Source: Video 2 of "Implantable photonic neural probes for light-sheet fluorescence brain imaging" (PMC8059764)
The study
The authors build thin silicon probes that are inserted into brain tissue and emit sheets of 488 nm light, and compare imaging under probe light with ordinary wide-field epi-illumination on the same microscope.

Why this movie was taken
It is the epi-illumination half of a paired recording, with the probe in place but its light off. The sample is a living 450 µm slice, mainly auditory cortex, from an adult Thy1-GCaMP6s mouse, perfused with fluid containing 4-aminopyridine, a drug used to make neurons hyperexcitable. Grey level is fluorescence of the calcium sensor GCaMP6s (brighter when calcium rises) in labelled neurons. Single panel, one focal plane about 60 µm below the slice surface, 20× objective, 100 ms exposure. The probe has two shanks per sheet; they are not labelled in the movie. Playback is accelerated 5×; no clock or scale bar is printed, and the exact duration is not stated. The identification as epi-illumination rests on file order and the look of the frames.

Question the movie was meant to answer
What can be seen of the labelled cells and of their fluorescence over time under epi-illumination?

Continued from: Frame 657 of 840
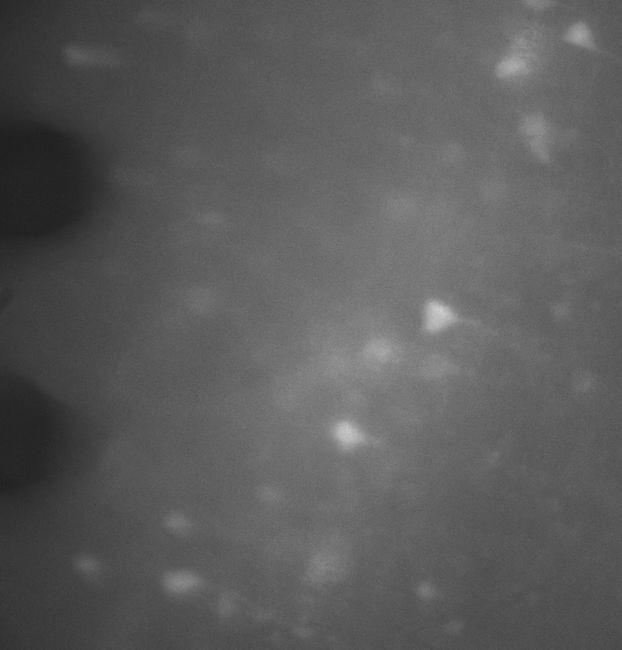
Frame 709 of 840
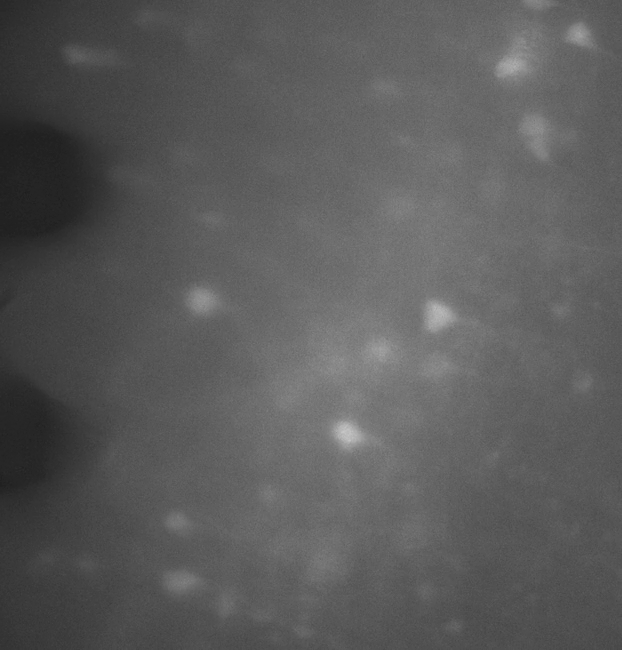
The rounded soma begins another sustained firing episode while several neurons beyond the lower shank recover. Its re-emergence was the start of this episode: GCaMP6s signal rises quickly over about the first second, at one exposure per frame, then climbs more slowly for another 2 s or so and stays high, with a short process becoming visible. The steep part matches its earlier onsets. The soma between the triangular and brightest cells peaks in the same seconds, then begins to fade.

Meanwhile, the small soma beyond the lower shank loses most of its signal, mainly in the second half, and another farther toward the field edge does the same in step with it. The blurred patch beyond the brightest soma weakens more gradually, and the triangular cell dims modestly as its process becomes harder to follow. Their firing has probably thinned, letting pumps and exchangers lower calcium.

The brightest soma changes little, and its neighbours' opposite changes argue against bleaching or refocusing. The overlapping rises did not spread visibly, so the late onsets did not lead to a network discharge.

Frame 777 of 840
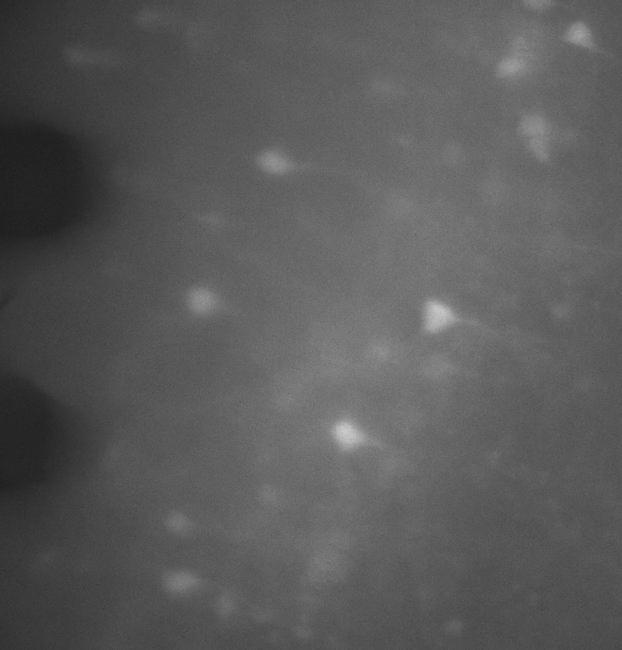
The soma between the upper shank and the tissue centre starts another firing episode, so its near-disappearance was again reversible recovery. It stays hidden for at least the first second, at one exposure per frame, then brightens over about 2 to 3 s and levels off. Its long process is already traceable when the soma is still dim. Back-propagating spikes or dendritic calcium entry would explain this, because a thin dendrite's high surface-to-volume ratio lets its calcium rise faster than the soma's.

The triangular cell brightens modestly from early on and its apical process becomes traceable again, probably as firing increases. The rounded soma holds most of its signal.

Others recover: the blurred cell beyond the upper shank dims early, the soma between the triangular and brightest cells fades gradually, and a soma farther out, probably the ring-like one, is almost lost by the end. Falling and rising neighbours, with no haze surge, again indicate staggered 4-aminopyridine-driven firing, not refocusing or a network discharge.

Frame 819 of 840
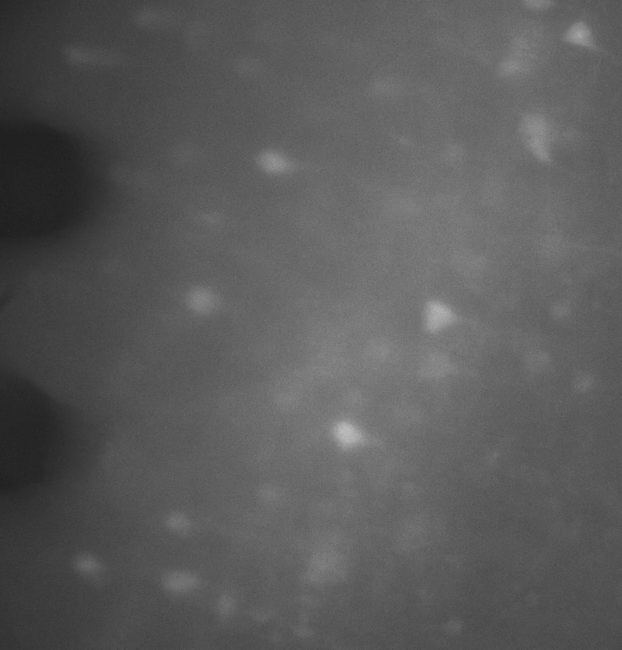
Previously dim neurons start firing at different times while established cells lose calcium signal. A soma farther out than the triangular cell emerges within the first second, at one exposure per frame. Beyond the lower shank, a small soma is faint by about 1.5 s and then brightens over the next 1 to 2 s, staying high; calcium probably enters faster than it is cleared. A diffuse patch beyond the brightest soma strengthens later, probably out-of-focus neuropil or a deeper cell, and just before the end another soma, between the triangular cell and the one farther out, lights up quickly for the first time.

The triangular cell holds its signal for most of the interval, then dims late with its apical process. The rounded soma loses about a quarter, mostly late, and one cell in the far bright group fades throughout, as calcium is presumably cleared. The soma between the upper shank and tissue centre keeps its somatic signal while its process weakens, consistent with faster dendritic clearance.

The brightest soma also weakens late, so slight defocus may contribute, but it would not explain the staggered new somata. Without a clear haze surge, firing still looks scattered.

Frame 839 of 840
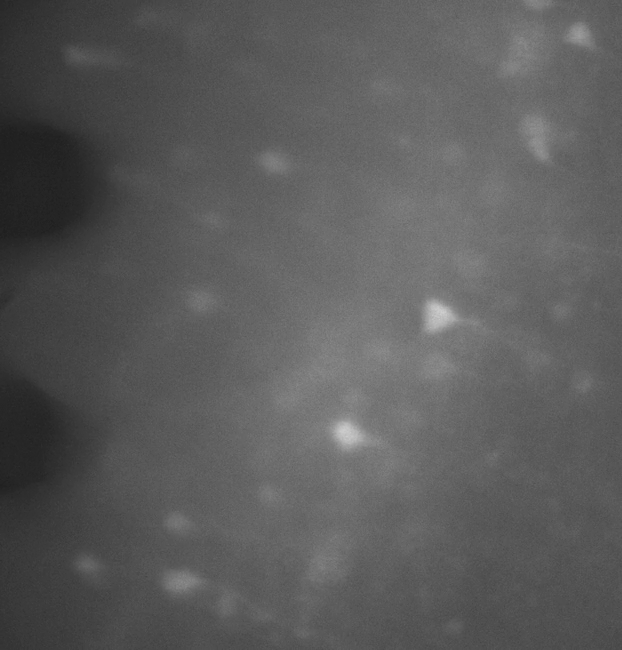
Three pyramidal cells gain calcium signal together as others recover. The triangular cell dims slightly for about half a second, at one exposure per frame, then brightens by half within about 1.5 s as its apical process reappears. The brightest soma and its process strengthen over the same period, and the broad soma beyond the lower shank rises mostly late, showing a long, thin process. This fits spike bursts with calcium entering the dendrites, perhaps with excitation shared under 4-aminopyridine.

Meanwhile, the rounded soma dims steadily from the start, the soma between the upper shank and tissue centre loses about a third, and a blurred cell in the far bright group weakens a little more, as expected when firing thins and calcium is cleared. A return from the slight defocus suspected earlier could contribute, especially to the brightest cell, but the blurred cell beyond the upper shank also brightens, which refocusing would not explain.

The haze does not surge, so the recording ends without a visible network-wide discharge. Epi-illumination resolved repeated episodes in individual neurons, but sparse spikes and deeper activity may remain hidden.

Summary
Excitatory neurons in this slice, mostly pyramidal by shape, fire in long, separate episodes. Spikes admit calcium, which GCaMP6s reports as slow brightening; pumps and exchangers then clear it. By blocking potassium currents, 4-aminopyridine should favour spiking, transmitter release and dendritic calcium entry, but the movie has no drug-free comparison.

At one 100 ms exposure per frame (assumed), the recording lasts about 84 s. The haze rises smoothly from the first frame, by about 14% in the central tissue within 4 s and about 20% by 10 s, then stays within about 2% of a plateau. This could be neuropil recruitment, settling excitation light, or both; some cells dim meanwhile, so it is not illumination alone. From 5 to 10 s several dim neurons emerge. The rounded soma fades by 15 s, then starts new episodes at about 17, 43 and 66 s. The soma between the upper shank and tissue centre activates near 8, 39 and 74 s. Activity clusters around 46–51 s without spreading, and several cells recover together by 60 s. The triangular cell fluctuates but never disappears. No abrupt haze surge, and so no network-wide discharge, is visible.

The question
The movie answers this partly. Epi-illumination shows roughly ten distinct somata at first, some proximal apical processes, and many blurred cells within a diffuse haze. Large, slow changes in individual neurons are clear. The small soma beyond the lower shank is absent in frame 1, present in 77, absent in 387 and back in 599. The rounded soma is bright in frames 1 and 77, weaker in 387 and nearly lost in 599. Dendritic signal is clear beside the triangular soma in frames 387 and 839.

Single spikes, quiet labelled cells and the depth of blurred sources are not resolved. This movie alone cannot show what epi-illumination misses.

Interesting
1. Three neurons restart repeatedly: after 23–26 s in the rounded soma, 30–35 s in the one near the upper shank, and 31–42 s in the small one beyond the lower shank. Each cell climbs at nearly the same rate to nearly the same plateau every time. Each may have its own slow, all-or-none cycle, or the sensor may saturate while inputs vary. The recurrence is clear; a rhythm is uncertain with so few cycles. Longer recordings, patch clamp and glutamate-receptor blockers would separate these explanations.

2. A cell in the far bright group, bright at the start, falls to less than half by frame 329, recovers by 365 and fades again from about 760. Long brightness can therefore be activity and need not mean high expression. Its return argues against drift or bleaching, while a sharp neighbour stays visible. Tetrodotoxin would test whether spiking sustains it.

3. In all three episodes of the upper-shank cell, its distal process reaches half its rise about 0.6–0.8 s before the soma, and weakens while the soma stays near plateau. A thin compartment would load and clear faster, as depolarised cultured hippocampal neurons show for loading (PMC9795003); dendritic initiation is also possible. The lead is repeatable, but the two onsets are too close to tell which compartment starts. Fast two-photon imaging with somatic recording would tell.

